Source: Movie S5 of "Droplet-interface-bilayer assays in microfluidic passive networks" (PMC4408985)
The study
The authors build a microfluidic device that makes lipid-coated water droplets in oil (hexadecane) and lines them up in traps with pillars on both sides, so that touching droplets can form artificial lipid bilayers. They use fluorescence to study transport across these interfaces. There are no cells.

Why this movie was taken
It tests whether droplet interfaces can host ion channels. Five droplets sit in a row in an alternating ABABA pattern. Acceptor droplets (1, 3, 5) contain 250 µM Fluo-8, a dye that brightens when it binds calcium and is described as unable to cross a bilayer, with 2 M KCl. Donor droplets (2, 4) contain 1 M CaCl2 and 2 µg/ml α-haemolysin, a pore-forming protein. The lipid is DPhPC (5 mg/ml in hexadecane). Top panel: fluorescence (FITC filter); bottom panel: bright field of the same trap. The printed clock runs from 0 to 38 min, about 30 s per frame as calculated from the frame count. No scale bar.

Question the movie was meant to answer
Does the fluorescence of the droplets change over time, and if so in which droplets and when?

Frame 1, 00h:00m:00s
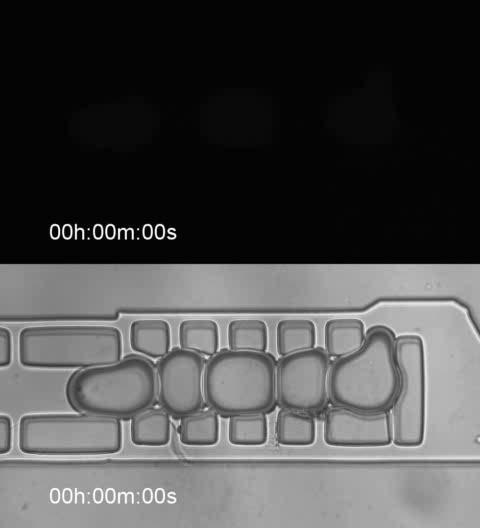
Five aqueous droplets sit in a row, each coated by a DPhPC monolayer. Where two monolayers meet and squeeze out the oil, they can zip into a bilayer, a cell-free stand-in for a membrane. A bare bilayer is nearly impermeable to ions, so calcium should stay in donors 2 and 4. α-Haemolysin, supplied in those donors, is known from other work to insert as a monomer and assemble into a heptameric, water-filled pore about 1.4 nm wide at its narrowest. Such pores would let calcium run down its steep gradient into acceptors 1, 3 and 5. The supplement says the acceptors also hold 333 µM EDTA, which binds calcium tightly and without light, so it should take much of the first calcium before Fluo-8 brightens. The experiment asks whether these interfaces can host working pores.

At time zero, little calcium has reached the dye. The two end droplets and the middle one glow barely above background, probably from calcium-free Fluo-8, while both donors are dark, so the dye is still confined to the acceptors. All four neighbouring pairs are pressed together along flattened contacts, the geometry a bilayer needs, although bright field cannot prove that the oil has fully drained. Droplet 3 touches two donors and each end acceptor only one, so calcium supply may differ among them.

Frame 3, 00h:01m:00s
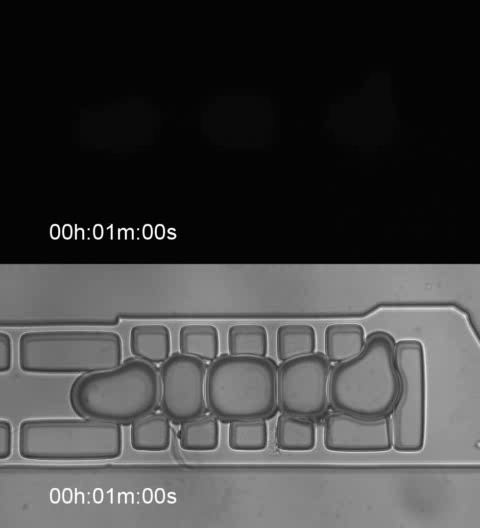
The dye still sees no calcium: over the first minute, Fluo-8 in acceptors 1, 3 and 5 stays at its starting faint glow and the donors stay dark. No neighbouring droplets have fused, since all four boundaries persist and mixing with 1 M CaCl2 should brighten an acceptor abruptly.

This silence does not yet argue against pores. Oil may still be draining from the contacts, and α-haemolysin must reach a true bilayer, assemble and insert. Even then, the first few pores would probably go unnoticed, because calcium entering one ion at a time is diluted through a whole droplet and mostly captured by EDTA before it can light the dye.

The only mechanical change is small: within the first minute the end acceptor on the open side of the trap, with the adjacent donor, settles slightly inward relative to the pillars. This is probably relaxation of the packed row or residual oil flow, and it leaves the contacts intact.

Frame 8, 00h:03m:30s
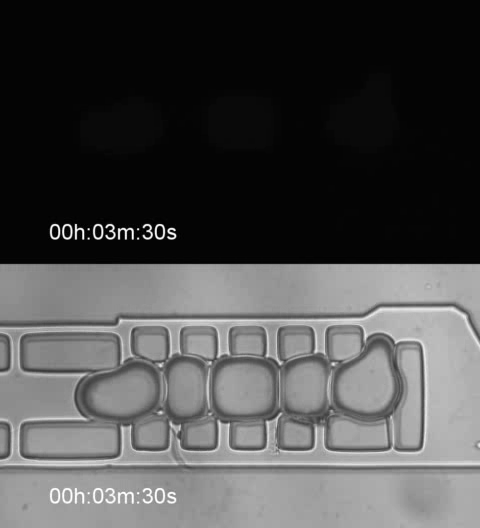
No calcium entry registers in the dye yet. Through 3.5 min, Fluo-8 in all three acceptors stays at its starting faint glow and the donors remain dark, so neither calcium entry nor dye leakage is visible. All four boundaries persist, so no droplets have fused. The silence fits contacts that have not yet become bilayers, pores still too few to register, or a small calcium inflow being captured by the acceptors' EDTA, and it cannot separate these.

The row itself is slowly compacting. The open-side acceptor and its neighbours creep steadily toward the closed end, while the far acceptor stays braced against its pillar, so the earlier inward settling was the start of a continuing drift. Residual oil flow or draining of oil from between droplets probably drives it. Water may also be leaving the donors, since 2 M KCl is osmotically stronger than 1 M CaCl2, but the shift is too small to show a volume change.

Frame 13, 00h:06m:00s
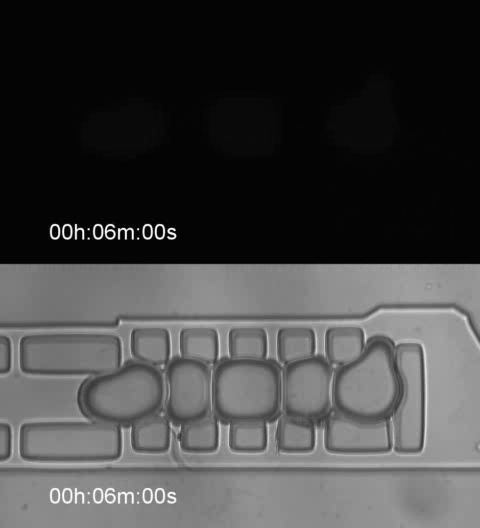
Calcium still does not register in the dye: through 6 min, Fluo-8 in all three acceptors stays at its starting faint glow and the donors remain dark. This silence rules out a large leak but not a small one. Fluo-8 binds calcium with an affinity near 389 nM (PMC4078004), whereas EDTA near neutral pH binds it more tightly, so 333 µM EDTA shields the dye at first. A simple binding estimate suggests that about 100 µM calcium, spread through an acceptor, would load only a few per cent of the Fluo-8. Lasting faintness can therefore mean oil-filled contacts, absent or few α-haemolysin pores, or pores already feeding the chelator.

The row keeps creeping toward the closed end relative to the pillars, led by the open-side acceptor, and all four boundaries stay intact, so no droplets have fused. The darker droplet edges at 6 min come with dimming and softer focus across the whole field, so they are not evidence of bilayer formation.

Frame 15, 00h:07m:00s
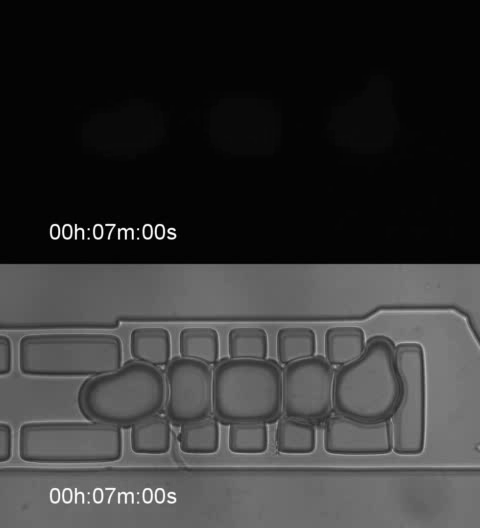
No calcium reaches the dye at this sensitivity: from 6 to 7 min, Fluo-8 in all three acceptors keeps its starting faint glow, with no difference between the middle acceptor and the end ones. The donors add a second test. Any Fluo-8 that crossed into 1 M calcium would bind it at once and shine, so their continued darkness argues against appreciable dye leakage the other way, through gaps or partial fusion. The lipid-coated interfaces are therefore still preventing bulk mixing, but this cannot show whether the contacts still hold oil, are bilayers waiting for α-haemolysin pores, or already pass a little calcium that EDTA removes.

All four boundaries persist, and the open-side acceptor moves only very slightly further inward, so the row is still settling slowly without rupturing. The overall darkening in bright field also affects the empty device, so it says nothing about the droplets.

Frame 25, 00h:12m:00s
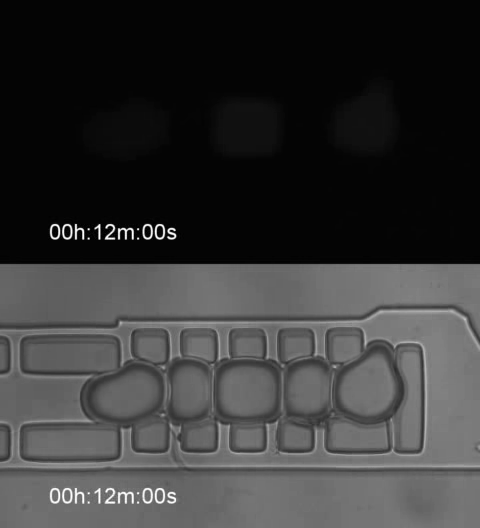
Calcium has begun to reach the dye. Fluo-8 in the closed-end acceptor first edges above its starting glow at about 7.5 min, and the middle acceptor follows by about 9 min. By 12 min both stand at roughly 2.4 times their starting glow, still dim in absolute terms. The open-side acceptor has gained less, about 1.4-fold, and the background is unchanged, which argues against a field-wide illumination shift. The gradual onset, with dark donors and intact boundaries, fits slow entry through a few α-haemolysin pores rather than fusion, although a small non-pore leak would look similar. Because EDTA takes much of the first calcium, entry probably began before the glow rose.

The number of donor neighbours cannot explain the whole pattern, because the two end acceptors each touch one donor but brighten unequally. Each interface probably differs in how soon its oil drained, how large its bilayer is, or when its first pores inserted.

The closed-end acceptor is also drawing back its squeezed tip and rounding, probably because interfacial tension pulls it toward a more compact shape, while the row's inward creep slows almost to a stop after about 9 min.

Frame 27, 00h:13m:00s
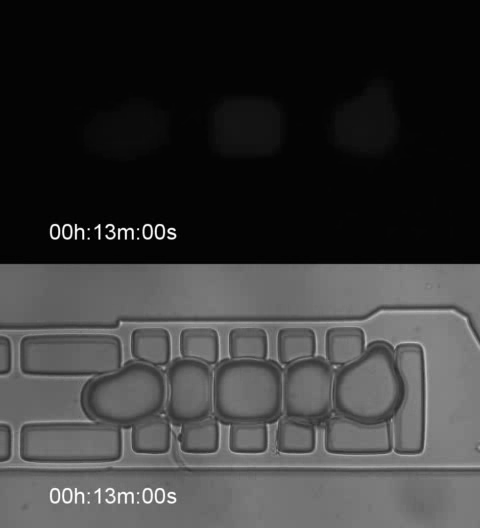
Calcium entry is still slow, but it continues in the middle acceptor. Over this minute its Fluo-8 gains about another fifth to a quarter above background, edging ahead of the closed-end acceptor, which rises only a few per cent. The open-side acceptor holds steady and still lags. The middle droplet's steady climb, rather than a jump up and back, makes a real calcium gain there secure.

The glow shows no bright band beside a donor. Calcium trickling in through a few α-haemolysin pores would probably spread through the droplet faster than it accumulates, so it would not mark which contact is leaking. The middle acceptor could be fed from either side or both.

The donors stay dark and all four boundaries hold, so there is no sign of fusion or obvious dye escape. The droplets scarcely move or change shape, so the row's settling has nearly paused.

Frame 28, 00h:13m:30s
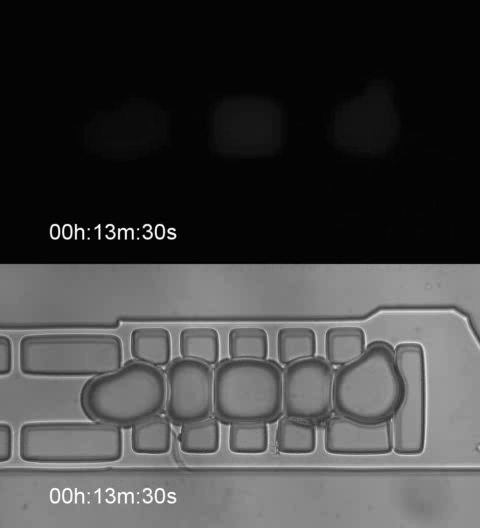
Calcium keeps reaching the middle acceptor: its Fluo-8 gains roughly a further sixth over these 30 s, a larger step than in the preceding half-minutes. The closed-end acceptor rises by less than a tenth and the open-side one does not visibly change. The slight brightening in bright field extends to the empty device, so it does not come from the droplets.

Because bound calcium keeps the dye bright whether or not more is arriving, only the continuing rise shows a live leak, and the middle droplet has one. A growing step could mean more α-haemolysin pores, or the same inflow reaching Fluo-8 more fully as EDTA fills. In the end droplets this interval alone cannot tell a trickle from a pause. The donors stay dark and all four boundaries persist, so neither fusion nor dye escape is evident, and the droplets hold their positions and shapes.

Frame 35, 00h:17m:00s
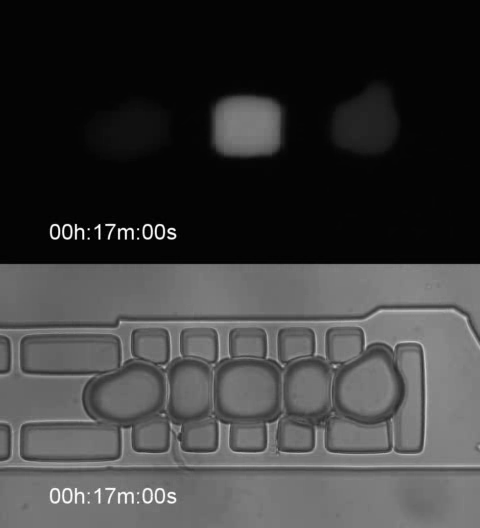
Calcium is now strongly lighting the middle acceptor, and its dye brightens faster and faster. Its Fluo-8 climbs slowly until about 15 min, then steeply to a strong, even glow by 17 min, more than twenty times its starting level.

The upward curve has two likely sources. A fixed set of pores facing this large gradient should deliver calcium at a nearly constant rate, yet brightness would still accelerate as EDTA fills and leaves more of each new calcium for Fluo-8. More α-haemolysin pores inserting, or a second contact opening, would steepen it further. A widening non-pore leak remains possible without a pore-free control. Fusion is unlikely, because the boundaries persist and the rise takes minutes. Chloride is about 2 M on both sides, so incoming calcium is probably balanced largely by potassium leaving through the same pores.

The closed-end acceptor gains more modestly and the open-side one remains faint. Two donor neighbours may help the middle droplet reach its EDTA limit first. Its brightness lead far exceeds twofold, but EDTA makes brightness exaggerate differences in calcium received, so pore numbers cannot be compared from it. The donors stay dark, showing no obvious dye escape.

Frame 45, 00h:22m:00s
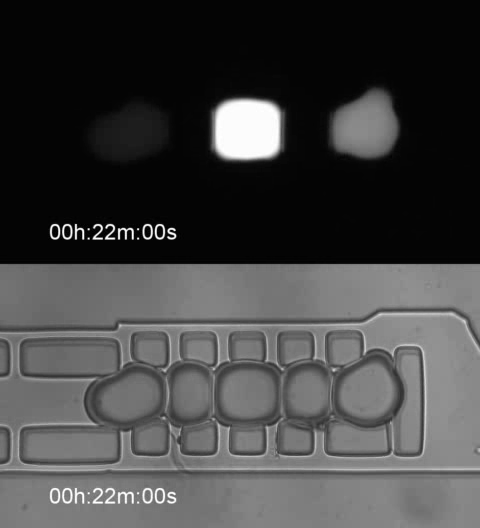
Calcium entry now shows strongly in two acceptors, and their rises are staggered. Fluo-8 in the middle acceptor keeps climbing steeply and its centre reaches the display's ceiling by about 19 min, so whether its dye is actually saturated can no longer be read. The closed-end acceptor speeds up progressively, most clearly from about 19 min, reaching by 22 min about the glow the middle one had at 17 min. The open-side acceptor stays dim but roughly doubles its glow above background.

This repeat of a slow start followed by acceleration fits each acceptor first filling its EDTA and then its dye, at a time set by its own inflow. α-Haemolysin pores accumulating separately at each contact, growing bilayer area or a non-pore leak could add to it. The two bright acceptors share donor 4, while the laggard touches only donor 2, so donor 4's contacts may be the more permeable, although the middle droplet also touches donor 2.

The boundaries persist and the donor interiors stay dark, arguing against fusion or substantial dye escape. Thin bright lines flanking the middle droplet are probably its light refracted at the curved interfaces, not dye entering the donors.

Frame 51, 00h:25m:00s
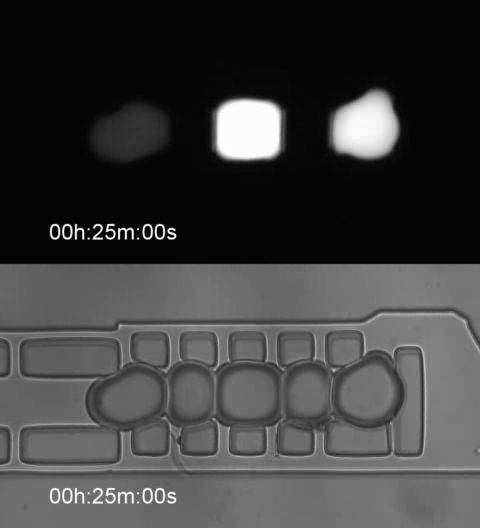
Calcium keeps pouring into the closed-end acceptor and the open-side one is now visibly gaining. Fluo-8 in the closed-end droplet climbs from a mid-level glow at 22 min almost to the display's ceiling by 25 min, at a nearly constant rate. Once EDTA is largely filled, a roughly constant set of α-haemolysin pores would give such a straight rise, although approaching saturation of dye or display could hide further pore insertion. Its glow peaks in the middle rather than beside donor 4, probably because the droplet is thickest there and calcium mixes quickly inside it.

The open-side acceptor is still dim but nearly doubles its glow over these three minutes, mostly after about 23 min, continuing its earlier slow gain. It touches only donor 2, so that contact is probably conducting too, through fewer pores or a smaller bilayer. The middle acceptor stays at the ceiling and is no longer informative. Donor interiors remain dark and all boundaries persist, so calcium entry across intact contacts still fits better than fusion.

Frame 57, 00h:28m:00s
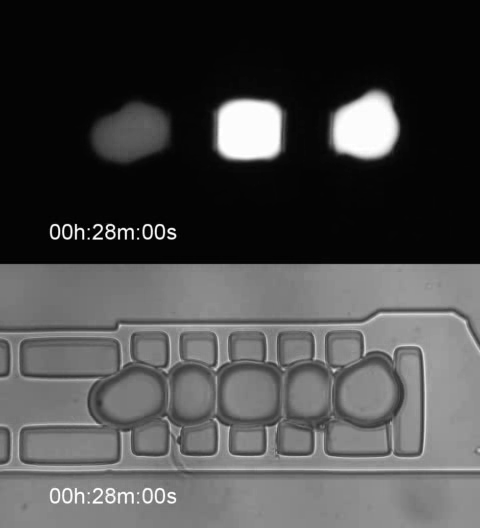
Calcium entry into the third acceptor is now plain, so both donors are feeding the dye. Fluo-8 in the open-side droplet rises steadily and roughly doubles its glow from 25 to 28 min. The droplet barely changes size, so dye concentration by water loss cannot explain this rise. It touches only donor 2 and the closed-end acceptor only donor 4, so at least two separate contacts probably conduct, while the middle droplet's source remains ambiguous.

The open-side droplet's lag is unlikely to reflect a calcium shortage, because filling 333 µM EDTA and 250 µM dye would take only a tiny fraction of 1 M calcium. Because this droplet had already gained faint glow by 12 min, a slower contact, with fewer α-haemolysin pores or a smaller bilayer, is more likely than one that stayed shut until now. A slower contact would also take longer to fill EDTA, which delays the visible rise.

The closed-end acceptor's centre reaches the display's ceiling by about 25.5 min and most of the droplet by 27 min, so further gain there is unreadable. Donor interiors stay dark and all boundaries persist, still arguing against fusion or appreciable dye escape.

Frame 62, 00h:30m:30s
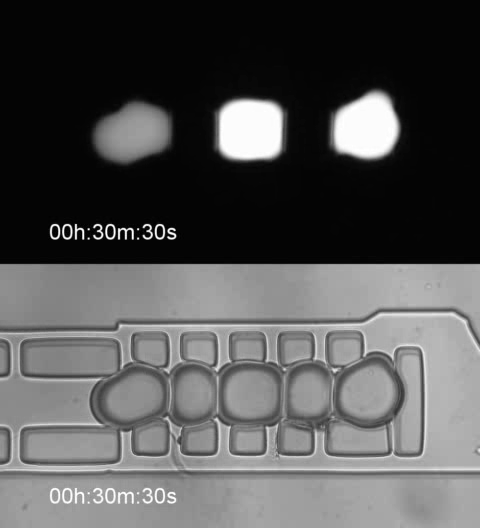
The open-side acceptor's dye is brightening faster, continuing the same slow start and acceleration as the other two, minutes later. Its Fluo-8 gains about 10 display levels per 30 s from 28 to 29.5 min and about 17 over the next minute, reaching a mid-level glow by 30.5 min.

Donor 2 can hardly have lost any of its 1 M calcium, so the driving gradient is essentially unchanged. Brightness does not simply follow the calcium delivered, because EDTA takes most of the early supply and Fluo-8 an increasing share as EDTA fills. A simple binding estimate gives about a 4- to 13-fold speed-up from this alone. The open-side dye has sped up more than that since its first minutes, so the contact is probably also becoming more permeable, as α-haemolysin inserts or the bilayer widens. Confidence is limited, because EDTA's real affinity here is unknown and an expanding non-pore leak or a nonlinear display could also steepen the rise.

The other acceptors remain at the display's ceiling. Donor interiors stay dark and all four boundaries persist, so there is still no sign of fusion or appreciable dye escape.

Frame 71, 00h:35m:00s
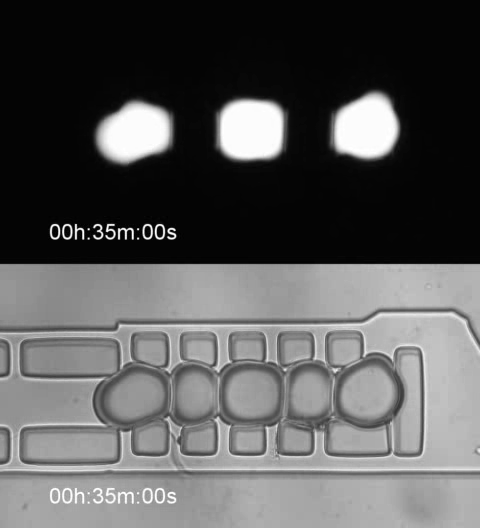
Calcium has now lit the last acceptor's dye to the limit of the display. Fluo-8 in the open-side droplet climbs steadily from mid-level, reaches the ceiling at its centre by about 33.5 min and across most of its area by 35 min. Its dimmer outer end is probably just thinner, since calcium should spread through the droplet within this time.

The open-side acceptor covers the stretch from mid-level to the ceiling in about three minutes, at almost the same rate as the closed-end one did. Donor 2's contact has therefore probably become similarly permeable by now, and the lag reflects the slower early phase, when EDTA was filling and α-haemolysin or bilayer area may still have been building up. The rise is far too large for the row's slight inward drift or any droplet shrinkage to explain.

All three acceptors are now unreadable beyond the ceiling, so continued inflow cannot be judged. Donor interiors stay dark and all four boundaries persist, so calcium has entered without visible fusion or appreciable dye escape. The pattern fits working pores, but only a pore-free control would exclude another leak.

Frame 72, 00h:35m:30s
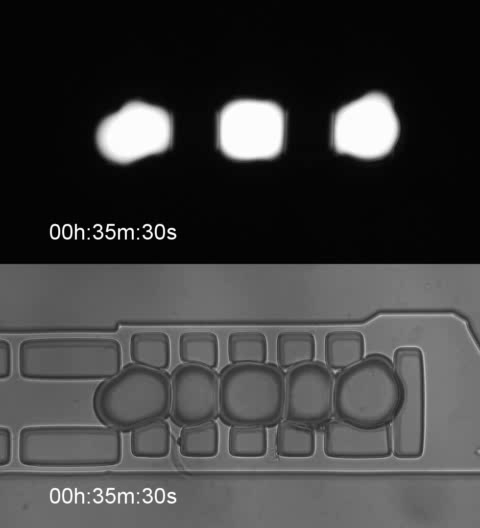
The system scarcely changed over these 30 s. Fluo-8 stays at or near the display's ceiling in all three acceptors, so calcium may still be flowing in without any readable sign. The bright-field darkening also covers the empty device, so it does not come from the droplets, which hold their positions and shapes.

The donor interiors remain dark, with only a faint even haze that fits light scattered from their bright neighbours, and all four boundaries persist, so the lipid-coated interfaces still prevent bulk mixing even after enough calcium has entered to light every acceptor. This does not show that the leak selects calcium over dye. Calcium's concentration gradient is about 4000 times that of the 250 µM dye, so in the time calcium fills an acceptor's dye, very little Fluo-8 would escape through the same opening. Dark donors therefore argue against fusion, but fit either α-haemolysin pores or another small leak.

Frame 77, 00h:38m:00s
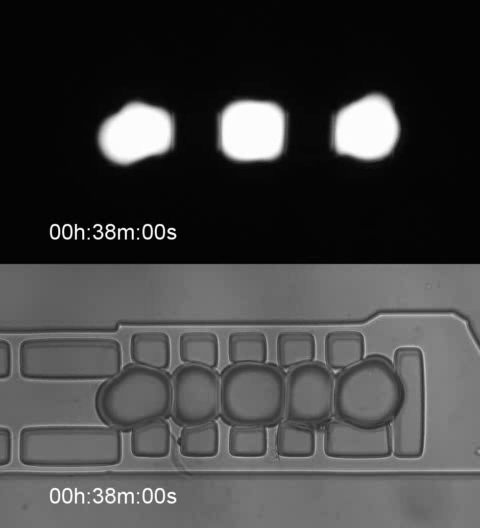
No further calcium gain can be read. Fluo-8 at the open-side acceptor's thinner outer end, the last part below the display's ceiling, shifts by only a few per cent and not steadily, while the other two acceptors stay at the ceiling. The open-side end of the row creeps slightly inward, continuing its slow compaction without rupture.

Over the whole movie, Fluo-8 brightens in all three acceptors but never appreciably in the donors. Faint gains start between about 7.5 and 10.5 min; the middle acceptor then rises steeply from about 15 min, the closed-end one from about 19 min, and the open-side one more gradually after about 23 min, reaching the ceiling last. These staggered rises, with all four boundaries still intact, fit contacts that conduct calcium at different rates, with EDTA holding back the dye at first and α-haemolysin pores or bilayer area probably accumulating. The movie therefore supports calcium transport across contacts without visible fusion, but it resolves no single pores and has no pore-free control, so a non-pore leak remains possible here. In a similar droplet array, calcium did not cross without α-haemolysin (PMC7736871).

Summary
Each water droplet carries a DPhPC monolayer, and touching monolayers can zip into a bilayer that blocks ions. α-Haemolysin from donors 2 and 4 can insert as water-filled pores, letting calcium run down its gradient into acceptors 1, 3 and 5. There 333 µM EDTA (listed in the supplement) binds much of the first calcium in the dark, and Fluo-8 brightens as EDTA fills.

For about 7 min no calcium registers in the dye. Faint gains appear in the closed-end acceptor at about 7.5 min, in the middle one by 9 min and in the open-side one by about 10.5 min. The middle one then rises steeply from about 15 min and reaches the display's ceiling by 19 min; the closed-end one accelerates at about 19 min, and its centre reaches it by about 25.5 min. The open-side acceptor speeds up gradually after about 23 min, and its centre is at the ceiling by about 33.5 min. All four boundaries persist and donor interiors stay dark, so no droplets visibly fused. The staggered rises fit contacts that conduct at different rates, with EDTA delaying the dye and pores or bilayer area probably accumulating. The row also compacts, mostly in the first 9 min and again later.

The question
Yes. Fluorescence rises in all three acceptors and never appreciably in the donor interiors. The acceptors are equally faint at 0 and 7 min. At 17 min the middle one is strong, the closed-end one modest and the open-side one faint. At 28 min two are at the ceiling and the third is rising; by 38 min all three are bright.

The movie answers clearly which droplets change and in what order they become bright. It answers timing partly, because faint onsets lie near the display's finest step, EDTA hides the first calcium, and the clipped display hides later increases. Whether α-haemolysin carries the calcium is only supported: no pore-free control is shown, and dark donors cannot exclude another small leak. In a similar array calcium did not cross without α-haemolysin (PMC7736871).

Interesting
1. All three acceptors start slowly, then accelerate. EDTA filling must account for part of this; a simple estimate allows about 4- to 13-fold, whereas the dye speeds up by roughly 20- to 50-fold. Permeability therefore probably also grows through pore insertion or bilayer widening (low to moderate confidence; EDTA's affinity and the display are uncalibrated). Calibrated, unsaturated imaging at several EDTA and α-haemolysin doses, with a pore-free control and bilayer capacitance recordings, would separate these.

2. The two earlier acceptors share donor 4, while the last touches only donor 2. Donor 4's contacts may have drained or gained pores sooner, or position in the trap may matter. Confidence is low with one row, and the middle droplet's source is unknown. Many traps, with donor positions varied and α-haemolysin omitted from one donor, would test this.

3. The acceptors' outlines shrink by roughly 10–15% as the row compacts. Osmosis across the contacts should instead swell them, since 2 M KCl is stronger than 1 M CaCl2. Net salt movement through pores, water loss to oil or device, or a change in droplet height could explain it. In a similar calcium array with α-haemolysin, acceptors also became smaller while donors grew, and volumes stayed constant without it (PMC7736871). Confidence is low without depth information; three-dimensional imaging with osmotically matched, water-saturated and pore-free controls would help.

